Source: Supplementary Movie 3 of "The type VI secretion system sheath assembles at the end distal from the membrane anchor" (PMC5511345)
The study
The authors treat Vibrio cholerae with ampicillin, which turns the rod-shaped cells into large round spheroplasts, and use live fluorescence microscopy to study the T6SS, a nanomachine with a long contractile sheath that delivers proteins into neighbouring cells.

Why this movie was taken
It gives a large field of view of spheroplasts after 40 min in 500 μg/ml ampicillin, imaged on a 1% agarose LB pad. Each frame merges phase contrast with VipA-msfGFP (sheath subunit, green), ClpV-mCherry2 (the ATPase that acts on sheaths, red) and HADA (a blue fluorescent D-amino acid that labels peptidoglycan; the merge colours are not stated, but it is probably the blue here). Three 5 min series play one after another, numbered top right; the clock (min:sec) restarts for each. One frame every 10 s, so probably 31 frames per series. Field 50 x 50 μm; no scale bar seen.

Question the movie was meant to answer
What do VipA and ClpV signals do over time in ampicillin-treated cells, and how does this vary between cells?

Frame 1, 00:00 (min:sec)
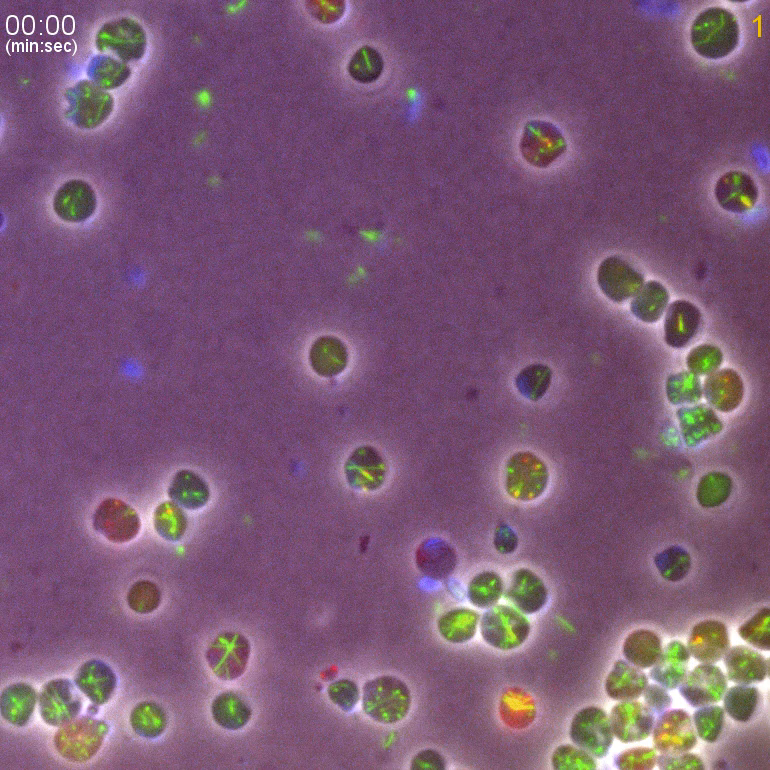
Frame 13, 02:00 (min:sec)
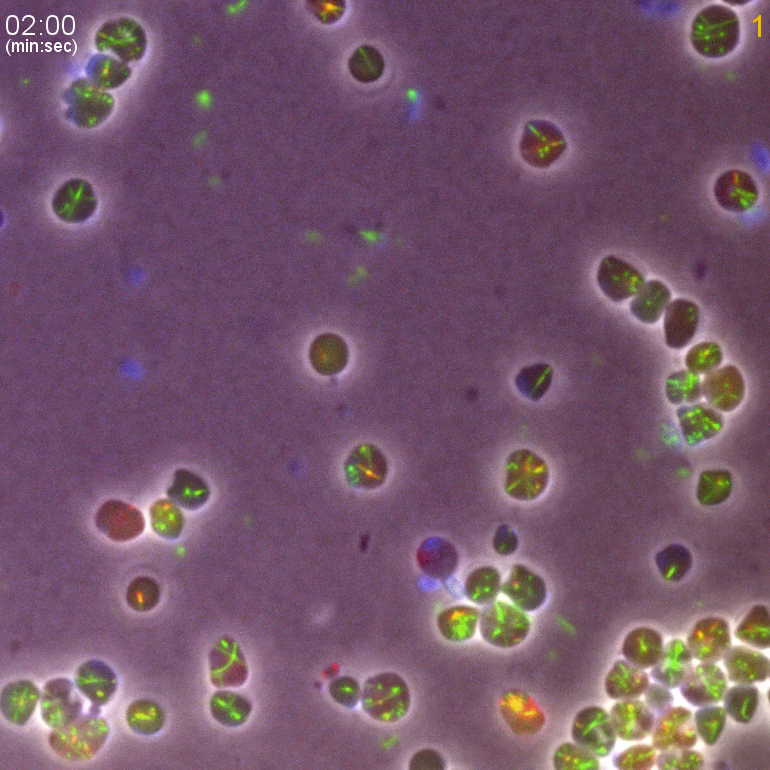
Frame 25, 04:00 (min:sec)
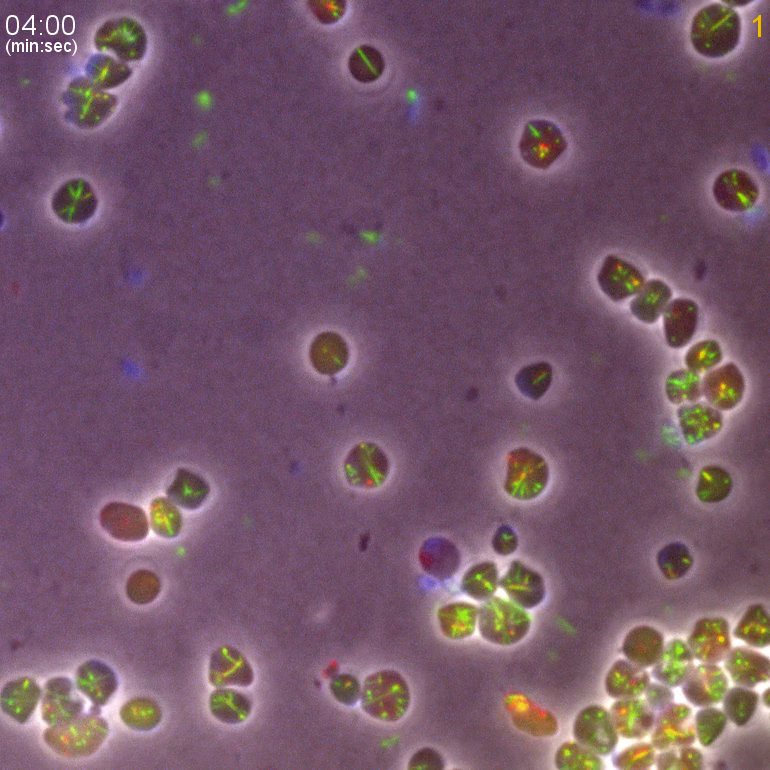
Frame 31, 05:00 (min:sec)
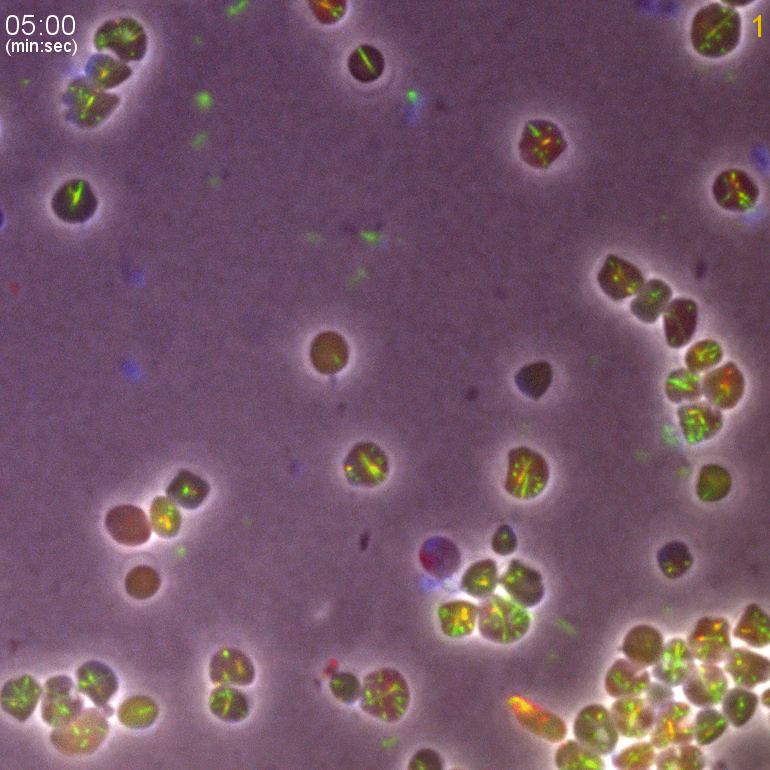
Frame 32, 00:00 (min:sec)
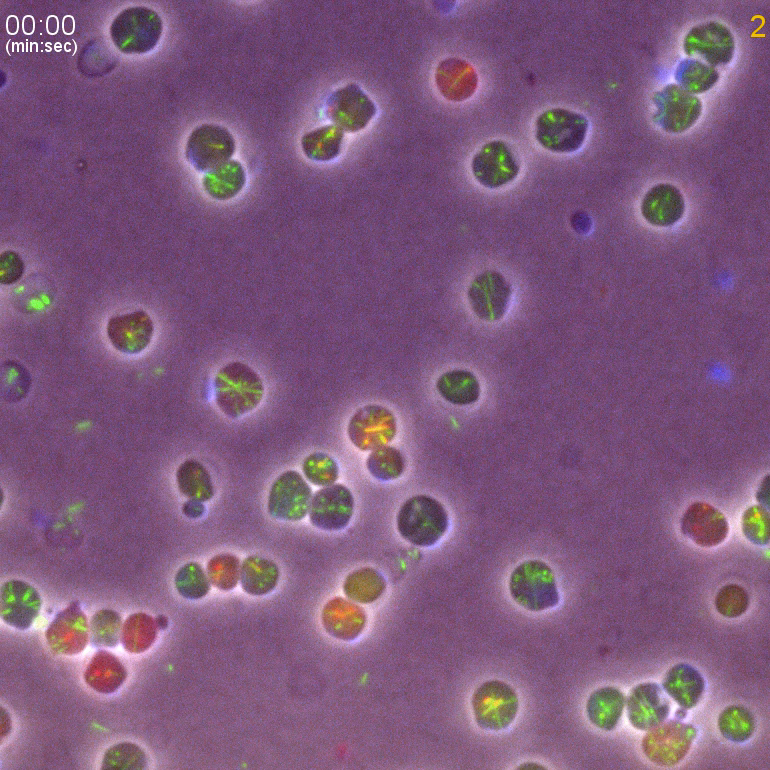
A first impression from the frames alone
One spheroplast fires its sheaths as a near-synchronous volley, then assembles little although diffuse VipA returns. Seen: diffuse VipA dims as several sheaths form a star by about 01:00. The sheaths condense and gain ClpV together, and are nearly gone by 02:00. The cell then stays mostly diffuse, with one small spot for over a minute, and only a short thin sheath appears from about 03:50 to 05:00. Inference: sheaths within this cell share a trigger or age together, although cells are out of step with each other. Because diffuse VipA is partly restored but assembly stays weak, initiation (baseplates, tube or spike parts, energy) may limit the second round rather than free VipA.

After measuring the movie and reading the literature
One cell's burst of sheaths looks like chance
In 1 of 128 rounded Vibrio cells singled out for study, three secretion sheaths fired one after another within about half a minute before a quiet spell, and the other cells show no general sign of coordinated firing, so chance is a sufficient but unproven explanation.

What cannot be tested comes first: the movie has no baseplate, Hcp or energy marker, no z-stack and 10 s sampling, so the cause of this one cell's quiet spell is open.

The event is real. In 1 isolated Vibrio cholerae spheroplast, assembled VipA rises about threefold by 50-60 s, is gone at 140 s and stays low to the end. But the sheaths neither start nor fire together. Two structures are present at the first frame and two nucleate at 10-20 s. Three contract in turn at roughly 35, 55 and 65 s. The later 'small spot' grows to a plateau, persists, gains ClpV and fades, so it is probably a sheath seen end-on. Diffuse VipA does return after bleach correction (35 to 42-45; start 45), but the raw value ends as low as during the star.

Does this need a shared trigger? Three of five random events fall within some 30 s with probability 0.21, and the cell was picked from many. I first found that series 1 and 2 overlap: 11 cells appear in both, and were removed. In 97 unique large cells, ClpV onsets in opposite halves lie within 20 s in 60 of 401 pairs (15.0%), against 17.3% for chimeras of unrelated cells and 37.3% for mirrored cells, synchronous by design. The 26 cells with few sheaths agree: 14 of 107 pairs, chimeras 17.1%, mirrored 32.0%. So tight volleys are not general. The test has limits: it cannot detect bouts spread over 50 s in low-content cells, nor volleys in a few cells only.

Long quiet runs occur in 8 of 128 unique cells: 7 of 17 with low sheath content, none of 72 with high content. Small numbers acting independently would give this; so would bouts limited to such cells. About three other cells also go from busier to near-bare, which speaks somewhat against a pure oddity. None of 6 spheroplast series in Movie 2 does so.

That initiation rather than VipA limits sheath number is reasonable but not shown by this cell. The nearest paper, the source itself, already reports fewer sheaths without vgrG1 and vasX, with faster growth ascribed to more free subunits; Movie 6 shows bright diffuse VipA with few sheaths. Agrobacterium effector mutants give the same lesson. The source calls assembly timing random and contraction stochastic.

I conclude, at about 65%, that this is a run of overlapping independent cycles in a cell with few sheaths. Seen: staggered events in one cell and no general synchrony at 20-30 s. Inferred: chance as its cause.

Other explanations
1. Shared age, not a trigger: S and NE nucleate within about 10 s of each other and fire 10-20 s apart. For: frames 2-8. Against: SE was older and NW already present. Likely for that pair (about 50%), compatible with chance.
2. A common trigger (energy, osmotic or envelope signal). For: temporal clustering in 1 cell. Against: staggering; no excess of close onsets in 97 cells or in the 26 low-content ones; mean opposite-half correlation -0.14 green (137 cells) and -0.16 red (140 cells), about 0 across cells (11 cells counted twice). The target itself is slightly positive (0.14 and 0.13). About 7%.
3. Initiation, not VipA, limits the second round. For: diffuse VipA partly returns while one or two sheaths form; mutant data in the source. Against: no baseplate, Hcp, VgrG or energy readout in the movie; chance suffices. Untested here; about 30% as the cause of this quiet spell.
4. Out-of-focus or end-on sheaths. For: the spot behaves like an end-on sheath; bleach-corrected total VipA falls about 14%. Against: sharp outline by eye and a rise in the diffuse pool. Probably part of the quietness; no z-stack, so not excluded.
5. Bleaching explains the late raw fall in diffuse VipA (reference 0.82 at frame 31), not the burst.

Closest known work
Nearest: PMC5511345 (source, opened). Same cells; states stochastic timing and shows that losing vgrG1 and vasX lowers sheath number while polymerisation is faster. Differs: no within-cell timing test.
PMC6945064 (opened at passages): in Agrobacterium, effector loss nearly abolishes sheaths at similar TssB-GFP abundance, so initiation rather than sheath protein limits. Same principle; other species, genetic evidence.
PMC4632598 (review, opened at passages): assembly 20-30 s, contraction, ClpV disassembly over tens of seconds, and subunit recycling in V. cholerae. Same cycle; no within-cell timing statistics in the passages seen.
PMC7545191 (opened at passages): V. cholerae sheath initiation and termination; says the contraction trigger remains elusive. No firing-time statistics in the passages seen.
PMC6657622 (abstract only): TssK dynamics track TssB in P. aeruginosa.
Six searches showed no paper on synchronous firing within one cell, which is weak evidence. Left as new: only a modest negative test of synchrony at 20-30 s.

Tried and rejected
First counts used 139-142 cells; they included 11 cells filmed in both series 1 and 2 and one non-dynamic object (3-41), so they were redone. Shuffling event times among cells gave fewer close pairs than chance (88 of 730 against 120.7); not claimed as anti-synchrony, because spot linking merges nearby events and the chimera gap is small (20 of 25 chimeras at or above real). The negative half-to-half correlation may come from sheaths moving between halves. Two of the 8 quiet cells (2-36, 3-27) sit among bright neighbours and their measure may be affected. Reuse of the NW and SE sites is visible by eye but was not tested.

